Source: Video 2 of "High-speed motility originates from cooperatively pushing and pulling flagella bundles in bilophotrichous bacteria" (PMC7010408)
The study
The authors combine 3D tracking, high-speed dark-field microscopy and hydrodynamic simulations to study how this spherical bacterium swims. MC-1 cells average about 1.3 µm across and carry two sheathed bundles of flagella on one hemisphere.

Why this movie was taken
It is part of an attempt to see the flagella bundles of a swimming cell. A live, unlabelled cell in artificial sea water swims in a 10 µm deep chamber, filmed by high-intensity dark-field microscopy (60x objective, 1424 frames per second, about 0.7 ms per frame; many frames in the file are repeats). Brightness is scattered light. Whole bundles cannot be resolved; the authors take bright spots on the cell surface as the parts of the bundles nearest the surface. Single panel, with tracking overlays: the blue line is the cell's track; the red dot probably marks a tracked bright spot; the yellow line or arrow is not explained. No scale bar or clock is shown.

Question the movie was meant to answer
Where are the bright spots on the cell relative to its swimming direction, and how do their positions change as it swims?

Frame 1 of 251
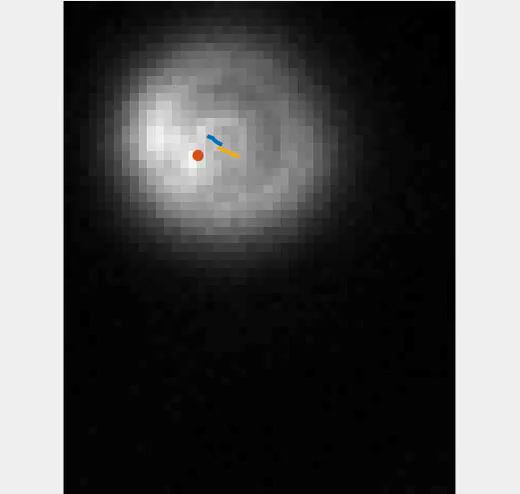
Magnetococcus marinus MC-1 is a spherical bacterium driven by two sheathed flagellar bundles rooted on one hemisphere. In work on this species, each bundle holds several flagella turned by rotary motors, and a chain of magnetite magnetosomes aligns the cell with magnetic fields. At this scale inertia is negligible, so thrust must balance drag at every instant and the body must counter-rotate against the bundles' torque. Because the bundles sit off to one side, they can also swing the body around its path, and MC-1 is known to swim fast along helical tracks. The open question is whether both bundles push from behind, both pull from the front, or one does each; the position of the bright spots relative to travel is the test.

Here the single cell scatters light unevenly: one side carries a broad bright patch, with the marked spot at its inner part, while the opposite side is dimmer. That asymmetry is what bundles lying close to one part of the surface could produce, though magnetosomes or storage inclusions could also scatter strongly. The recorded track is still very short, and one frame cannot show which way the cell is heading, so whether the bright side leads or trails is undecided.

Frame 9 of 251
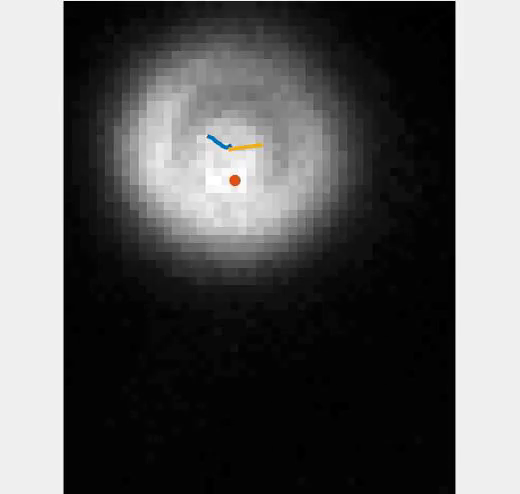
The cell turns much more than it travels over these few milliseconds or less, as expected if bundle torque is rotating the body or swinging it around its path. The marked bright spot moves around the cell centre by roughly a quarter turn, in small steps of the same sense, while the centre shifts by only a small fraction of the cell's apparent width. The broad bright patch spreads around the surface in that same direction, so this is probably real rotation of a scattering structure, such as a bundle near the surface, rather than flicker. Whether the whole body turns or the bundle sweeps across it cannot be separated here.

A fainter arc stays along the originally bright rim, now set apart from the inner spot. It could be a second bundle, but diffraction or a cell inclusion would explain it too.

Relative to the short net displacement, the spot starts mostly on the trailing side and ends at the flank. Such a brief wobble is not a reliable swimming direction, so pushing versus pulling remains open.

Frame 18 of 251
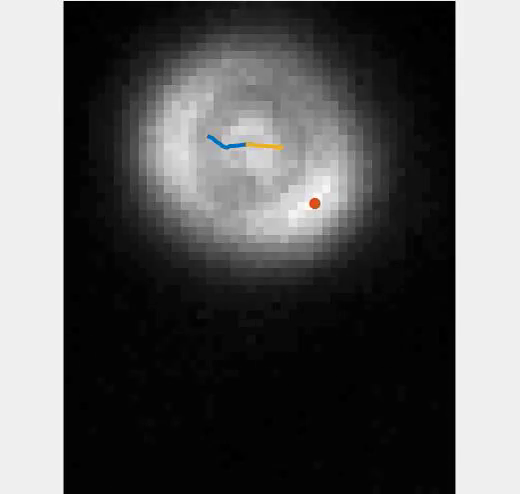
The cell keeps turning as it advances, and its brightest structure now lies on the leading flank instead of beside the path. The marked spot swings about 40° further in the same sense as before, but also moves outward from near the centre to the rim, where the patch narrows into a compact arc. Rotation purely in the image plane would not change that radius, so the body is probably tilting or rolling in 3D, or a bundle is sweeping over its surface. The marker could also have shifted to a different part of a broad patch. Most of the change comes early, then the spot nearly settles.

The fainter arc stays on the opposite, now trailing, rim, so the bright structures do not simply circle together. One bundle ahead and one behind would fit this layout, but an arc that stays put while the spot turns could equally be rim scattering under uneven illumination, or a cell inclusion. Net travel is still only about a seventh of the cell's blurred apparent width, too short to establish a stable heading.

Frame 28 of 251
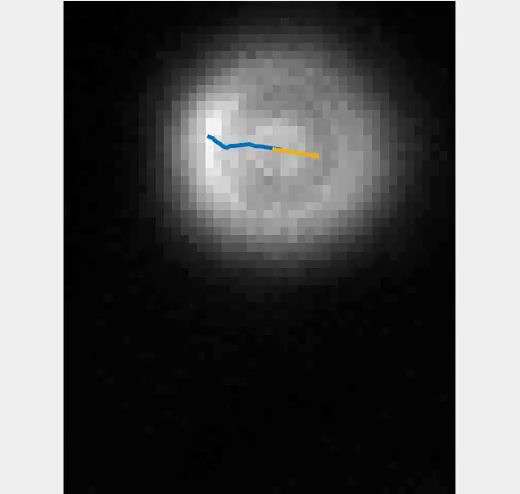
The cell now makes steadier headway, and its scattering has gone from two-sided to mostly rear-sided. The bright structure on the leading flank dims almost in place and is lost early in the interval, along with its marker, rather than circling round to the back. The two structures coexisted briefly, so one did not become the other. Probably a forward bundle lifted away from the surface, or body roll carried it above or below the focal plane; loss of scattering does not mean its motors stopped.

The trailing arc persists and is now the brightest structure, gaining contrast over the rest of the cell. A bundle held at the rear would fit. But the arc has kept the same side of the image since the start, even while the other spot swung round the cell, so part of it may be uneven dark-field illumination of the rim. Each frame is also displayed relative to its own brightest point, so the arc comes to dominate partly because the forward structure faded. Its position behind the cell is therefore weak evidence for pushing.

The path has straightened enough to make "trailing" more meaningful, although total travel is only about a quarter of the cell's apparent width.

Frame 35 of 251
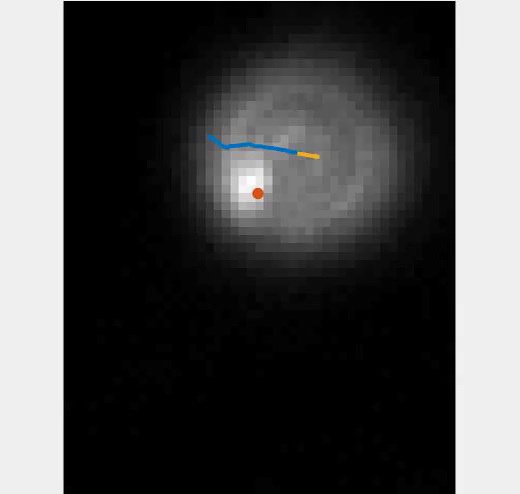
The cell keeps swimming on a nearly straight course, while its rear scatterer changes shape and swings off the travel axis. The trailing arc loses one end and gathers into a compact spot. The spot then steps around the cell centre by about 30-40° in one sense, from directly behind the cell to its trailing flank, staying at nearly the same radius. The body advances only about a tenth of its apparent width meanwhile, so this is motion relative to the cell and not just drift.

Probably a rear bundle is precessing around the swimming axis as the body counter-rotates, with a shorter stretch now close to the surface or in focus. A scattering inclusion carried by body rotation could look similar.

The marker now follows this rear structure, not the forward one lost earlier. No bright front structure returns, but the rest of the cell looks dimmer, perhaps through contrast rescaling, so its absence does not rule out a front bundle.

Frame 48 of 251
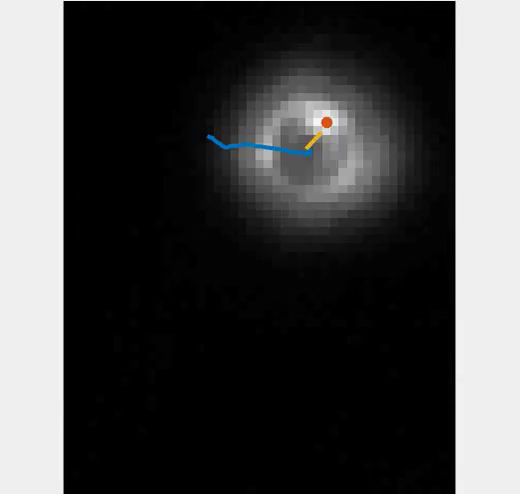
The cell is now turning in three dimensions, and its in-plane headway almost stops. The tracked scatterer moves inward from the trailing flank, loses contrast over the middle of the cell, then brightens on the opposite, leading flank. Probably a bundle, or an inclusion carried with the body, passes across the upper or lower face. The spot is indistinct midway, however, so the marker could have passed from one structure to another.

While it is faint, two parts of the rim stand out, one trailing and one on the leading flank, and they recede when the new spot brightens. Each frame is scaled to its own brightest point, so the rim would appear to brighten and fade in this way without changing, and the trailing part lies on the side of the image that has been bright from the start. They are poor evidence for two bundles. The cell's image also shrinks and becomes a dark-centred ring, suggesting a change in depth, so defocus adds to the pattern.

This weakens my earlier idea of a scatterer held at the rear. With the path bending and perhaps partly along the viewing axis, "front" and "rear" are again uncertain.

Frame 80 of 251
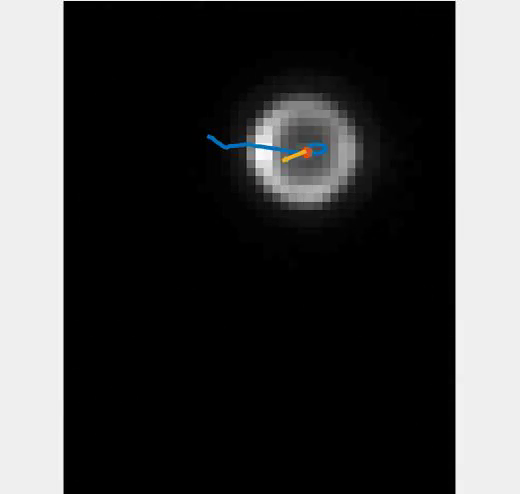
The cell swings through a tight loop and heads back over its earlier path, as off-axis bundle thrust could produce on a helical track seen partly end-on. The loop is only about a fifth as wide as the cell's ring-shaped image. Meanwhile that image loses its broad halo and sharpens, so the cell is probably also changing depth, which supports my earlier guess of motion along the viewing axis.

The compact spot moves from ahead of the cell to its flank as the path turns, then weakens into the rim. While a remnant of it is still visible, a second scatterer appears almost exactly opposite, briefly bulging past the body outline on the side the cell is then turning toward. The overlap makes two separate scatterers likely, and the bulge suits a bundle better than an inclusion. The bulge draws in to a compact rim spot, and the marker then moves across the face to the centre, where contrast is lost.

At the end one part of the rim looks brighter, ahead of the reversed heading. It lies on the same side of the image as the bright arc seen before the turn, so it is probably uneven illumination of the rim and not a structure that the cell carries.

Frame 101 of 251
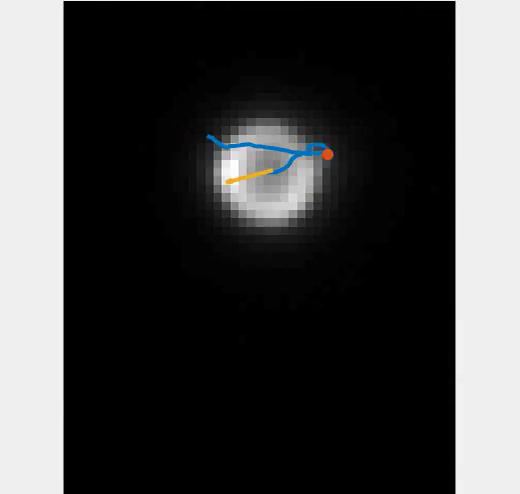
The cell leaves its loop and swims off on a curving path, and by the end a thin scatterer projects from its rear. Its centre advances by about 40% of the cell's apparent width, veering sideways and then back toward the earlier heading. The rim facing forward stays brightest, but it does so on the same side of the image whichever way the cell heads, so it probably reflects uneven illumination and is not evidence for a forward bundle.

The marker meanwhile moves from the cell's centre out to the rear flank, then around toward the trailing edge. For most of that path nothing brighter than the rest of the cell lies beneath it. At the end, a faint projection appears under the marker just outside the rear outline. A rear bundle reaching beyond the body would explain this, whereas an inclusion could not leave the body. Whether it is the bundle last seen before the crossing is unknown, because it was lost from view over the face.

The ring's dark centre also fills in, so a small depth change or body roll probably alters the scattering too.

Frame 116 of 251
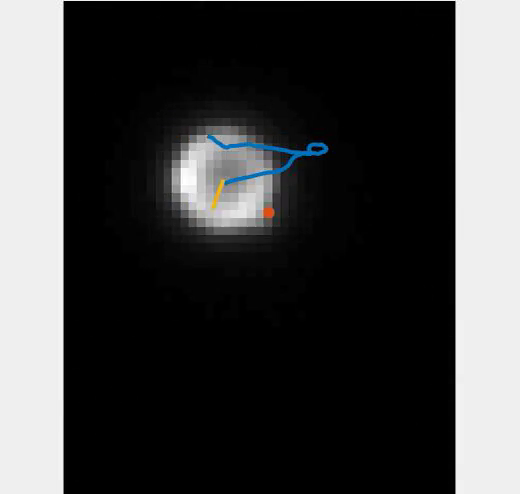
The cell swims almost straight, covering a little under half its apparent width, while a structure projecting from its rear sweeps round toward the trailing flank. The marked site turns roughly 50° at a fairly steady rate, about 7-8° per 0.7 ms frame, or some 30 turns per second if the frames are consecutive. A faint projection beyond the outline stays beneath the marker throughout and moves with it, clearest midway, so this is a real scatterer outside the body, which suits a bundle far better than an inclusion.

Its sense is opposite to that of the clear sweeps seen earlier, which ran inside the outline or over the face. A bundle precessing about an axis tilted to the image could appear to circle one way when it is above the body and the other way when below, so a change of motor direction is not needed.

The forward rim stays brightest and does not turn with the projection. As it also stayed put through the earlier reversal, it is probably illumination, so this stretch shows one rear bundle and says little about a forward one.

The unexplained overlay line swings sharply off the straight track; if it shows heading, another turn is probably starting.

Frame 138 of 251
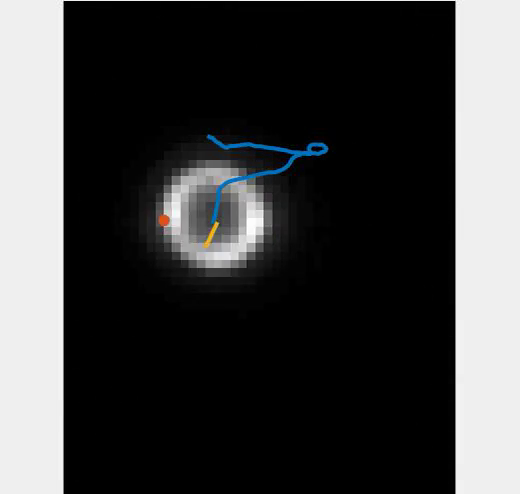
The cell turns about 70° off its straight run, toward the side where a scatterer juts out, then swims straight along the new heading, covering a little over a third of its apparent width in all. The structure on the trailing flank sweeps round to face the new heading early in the turn, still as a faint bulge beyond the body outline and still in the same sense. As in the earlier loop, the bulge suits a bundle better than an inclusion, and a bundle pulling off-axis could be steering the cell. One structure has thus gone from directly behind the cell to directly ahead, partly by its own sweep and partly because the heading swung to meet it. The turn also supports reading the overlay line as heading.

The bulge then fades, and the marker moves on to the flank rim, where no distinct spot lies beneath it, so its position is unreliable at the end. The rim keeps its bright and dark parts on the same sides of the image as the path turns, so that pattern comes mainly from illumination and does not mark a bundle at front or rear. The opposite flank does brighten beyond this fixed pattern late on, so a second scatterer there is possible, though the ring also sharpens and its centre darkens, as a depth change would cause.

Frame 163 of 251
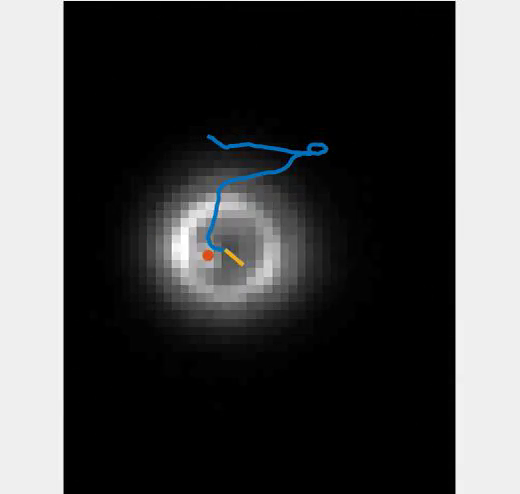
The cell turns again in the same sense as the last bend, by roughly 80°, slowing through the bend and covering about a third of its apparent width. Two bends in one sense suit a helical path seen in projection, although the earlier loop turned the other way. This time the cell turns away from a projecting scatterer: the marker moves beyond the flank, a faint bulge appears beneath it, and this brightens into a compact spot on the side that becomes the rear. The bulge reappears about where the earlier sweep would have carried it, so it is probably the same bundle, briefly hidden against the rim. An inclusion could not leave the body. Lying behind the new heading, it would suit a pushing bundle, but my idea that the cell steers toward the bulge does not generalise.

As the bulge emerges, the rim almost directly opposite is brighter than its usual illuminated level, which supports a second scatterer on the far side of the body. Its later fading coincides with the rear spot becoming the brightest point that sets the display scale, so the fading itself means little. Finally the marker moves inward over the face with a small bright patch beneath it, suggesting a bundle sweeping across the cell. The widening halo implies a depth change that may alter these brightnesses.

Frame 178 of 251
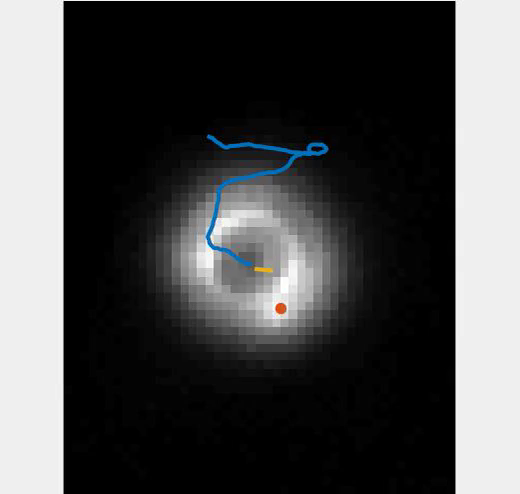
The cell picks up speed after its bend, then slows again by the end, while a scatterer sweeps from its rear, over its face and out to the leading flank. The marked spot turns just over 90° around the cell centre and moves outward, slowly at first and faster later. A small bright patch stays beneath it throughout, so this supports my earlier guess of a bundle crossing the upper or lower face. At the rim it becomes compact and bright, then projects beyond the outline, which suits a bundle better than an inclusion.

The rear rim appears to dim and then recover, but each frame is scaled to its brightest point, so part of this only mirrors the changing strength of the marked spot. More telling is an arc that becomes visible at the end on the rear flank, almost opposite the marked spot and away from the side of the rim that is always bright. It is probably a second scatterer, giving bright structures both ahead and behind, though the broadening halo suggests defocus contributes. The marked structure does not stay behind the cell, so its thrust direction remains undecided.

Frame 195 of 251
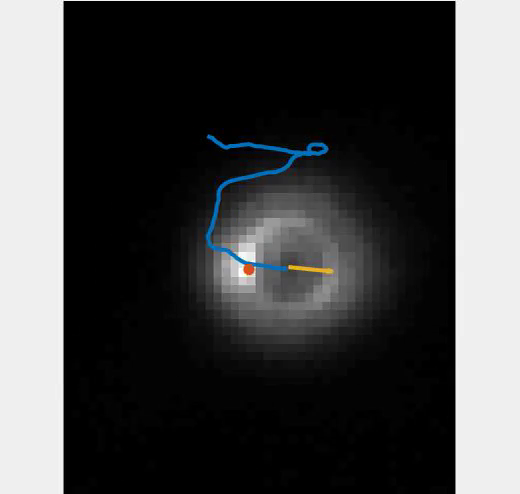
The cell speeds up along an almost straight course after a brief slowing, and its scattering shifts from both ends to mainly the rear. The compact structure on the leading flank loses its marker at once, lingers as a patch on the front rim, then fades. It does not sweep round to the back: an arc on the rear flank was already present while the front patch remained. That arc brightens, swings about 50° around the cell toward the point directly behind it, and condenses there. The marker reappears at its rearward end, so it has switched structures.

The arc sharpens into the brightest spot, nearly opposite the heading, while the cell advances about a quarter of its apparent width over the interval. A rear bundle drawing close to the surface and pushing would fit, with the front bundle now lifted away or out of focus. The arc's own rotation argues against a fixed illumination effect, although an inclusion turning with the body remains possible. Each frame is scaled to its brightest point, so the dimming elsewhere is exaggerated.

The overlay line lengthens as the cell accelerates, so it probably shows velocity, not just heading. Speed and rear brightness rise together, but one episode cannot show that this bundle causes the acceleration.

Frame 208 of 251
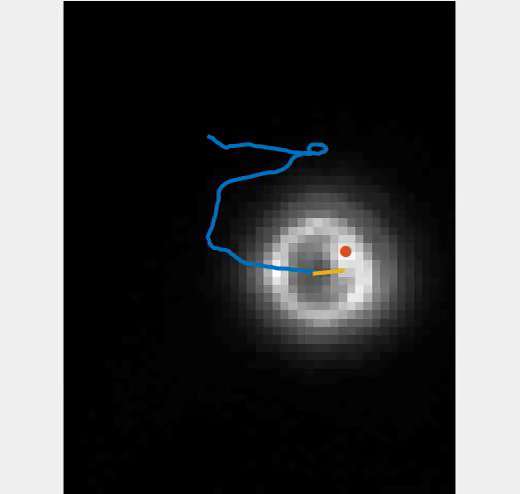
The cell slows to about a third of its peak in-plane speed, while a scatterer sweeps from its rear, across its face and to the leading flank. The marked spot first shifts to the trailing flank, still bright, then crosses the face and comes out near the front rim. A similar rear-to-front sweep, in the same sense, followed the previous bend, so this is probably a recurring movement, with a bundle precessing over the upper or lower face as the body counter-rotates.

Contrast under the marker is weak mid-crossing, so a switch of structures is possible, but a bright patch reappears beneath it at the end. The leading rim seems to brighten before the marker arrives and a rear patch remains after it leaves. Both lie where the rim has looked bright throughout, whichever way the cell headed, so they are weak evidence for a second bundle. The narrower halo and sharper ring suggest a depth change.

The velocity line shortens while the rear spot is still bright, weakening the link I noted between rear brightness and speed. Part of the slowing may be motion along the viewing axis. The line finally tilts slightly in the sense of the earlier bends, perhaps starting another.

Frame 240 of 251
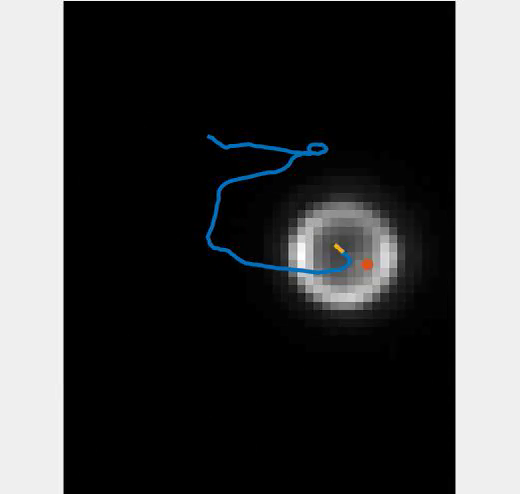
The cell swings through another bend in the same sense as the last two, turning about 130° in all and moving roughly half the width of its ring-shaped image. It slows midway, almost stopping in-plane, and most of the turn follows. Three bends in one sense fit a helical path, though the early loop turned the other way.

The spot on the leading flank reaches the rim, then merges into it and loses its marker. When the marker returns, it sits on a faint bulge beyond the outline, well round the cell from the lost spot and behind the new heading, so it has probably switched structures. The bulge gives way to a compact spot on the rear rim, and the marker then moves inward over the face, where contrast is weak. The loop and the previous bend showed the same order, so this is probably a recurring phase of the bundle's precession, with a bundle reaching outward before sweeping across the cell. The three bulges are about 27 ms apart if the camera frames are consecutive.

The rim's brightest part becomes the leading flank as the path reverses, but only because it stays on the same side of the image, as it has through every turn; it is probably illumination. The halo widened during the previous bend's sequence but shrinks now, so a depth change in one direction cannot explain both.

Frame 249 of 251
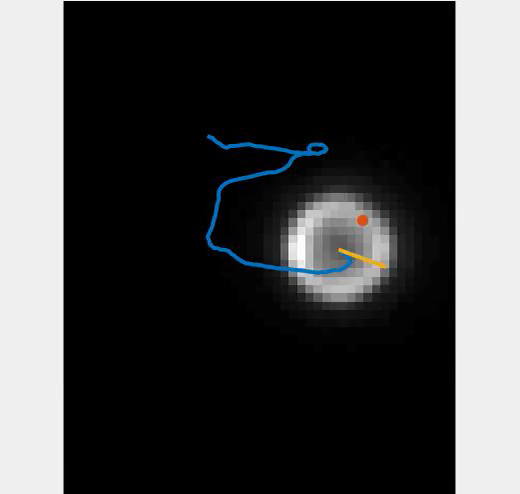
The cell nearly stalls after its bend, drifting less than a tenth of its apparent width, while a scatterer probably sweeps over its face from the former rear to a flank. The marked site lingers inside the rim, then turns roughly 70° in one sense around the cell centre and moves outward, fastest at the end. A pale patch lies beneath it at first as the inner edge of the rim thickens, but contrast is weak throughout and is lost once the marker reaches the rim. The bend before last ended with a similar sweep in the same sense, so a bundle precessing across the upper or lower face remains the best reading, although the structure could have been exchanged.

One part of the rim stays brightest and does not turn with the spot. It has kept that side of the image through all the turns, so it is probably illumination and does not count as a second scatterer.

The overlay line shortens, then lengthens and points almost back against the last heading. Since the cell has barely moved, this may signal an upcoming reversal or an unreliable estimate near the track's end, so I would not use it to call any scatterer pushing or pulling.

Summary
*M. marinus* MC-1 swims by rotating two flagellar bundles rooted on one hemisphere. At its scale thrust balances drag at once, the body counter-rotates against bundle torque, and off-axis thrust can bend the path into a helix. Only 117 of the 251 frames are distinct, so the movie covers about 82 ms if they are consecutive camera frames. Taking the focused ring as roughly 1.3 µm, the in-plane path is about 6 µm, averaging some 70 µm/s and peaking near 140.

The cell first rotates more than it travels (1-18), then swims nearly straight with its main scatterer behind or on the trailing flank (28-35). It makes a tight loop (48-80) and runs back with a thin structure projecting from its rear (101-116). Three bends follow (116-138, 138-163, 208-240), all in one sense but opposite to the loop, with runs and slowing between them, before a final near-stall (240-249). Spots repeatedly sweep across the face or around the rim, probably as bundles precess or the body rolls. Halo changes suggest vertical movement. A helix seen obliquely fits. The related coccus MO-1 often changes helix handedness [PMC7175107], and MC-1 bounces between close walls [PMC8092623], so either could add the mixed turns.

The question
Largely answered for position, not for thrust. Distinct marked spots alternate between ahead (11-18, 48-67, 118-127, 172-178, 208-215) and behind (30-37, 101-114, 148-159, 189-200, 230-240). Only about an eighth of clear sightings lie on a flank, where a third would be expected by chance. Spots change place by circling the centre, crossing the face, or fading while another brightens, and turns of the heading also exchange front and rear. Much of the rim's brightness keeps the same side of the image whichever way the cell heads, so it is mainly illumination and says nothing about bundles. Better evidence for two bundles is brief: a bulge with a bright structure almost opposite (63, 142-148), and a front spot with a separate rear arc that then rotates (178-195). This supports structures on opposite sides, sometimes one ahead and one behind. Single spots alternating ahead and behind do not prove that, because one rotating structure could also do so. Brightness is scaled frame by frame, and the movie cannot show which bundle pushes or pulls.

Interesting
1. Three times (63-80, 142-163, 228-240) a faint bulge beyond the outline becomes a compact rim spot, and the marker then moves inward over the face. The bulges are about 27 ms apart, each at a turn, and speed varies at a similar interval. This could be one bundle cycle tied to the path. Confidence is moderate, with only three cases. Labelling flagella or their sheath fluorescently and filming many bends would test it.

2. The cell slows strongly several times (about 41, 65, 208, 230, 240-249). Either it swims along the viewing axis, or bundle thrusts briefly oppose each other. Axial motion fits 41 and 208, where the halo is changing size, but is untested at the others, where the ring is already sharp. Calibrated 3D tracking, with and without a magnetic field fixing the axis, would separate these.

3. One projecting structure (101-127) circles the body in the sense opposite to the clear sweeps inside the outline. It may be a bundle passing on the other side of the body, or a second bundle moving independently. Confidence that it is a real structure outside the body is high; in its identity, moderate. Filming with two focal planes at once, and filming deflagellated cells, would decide.

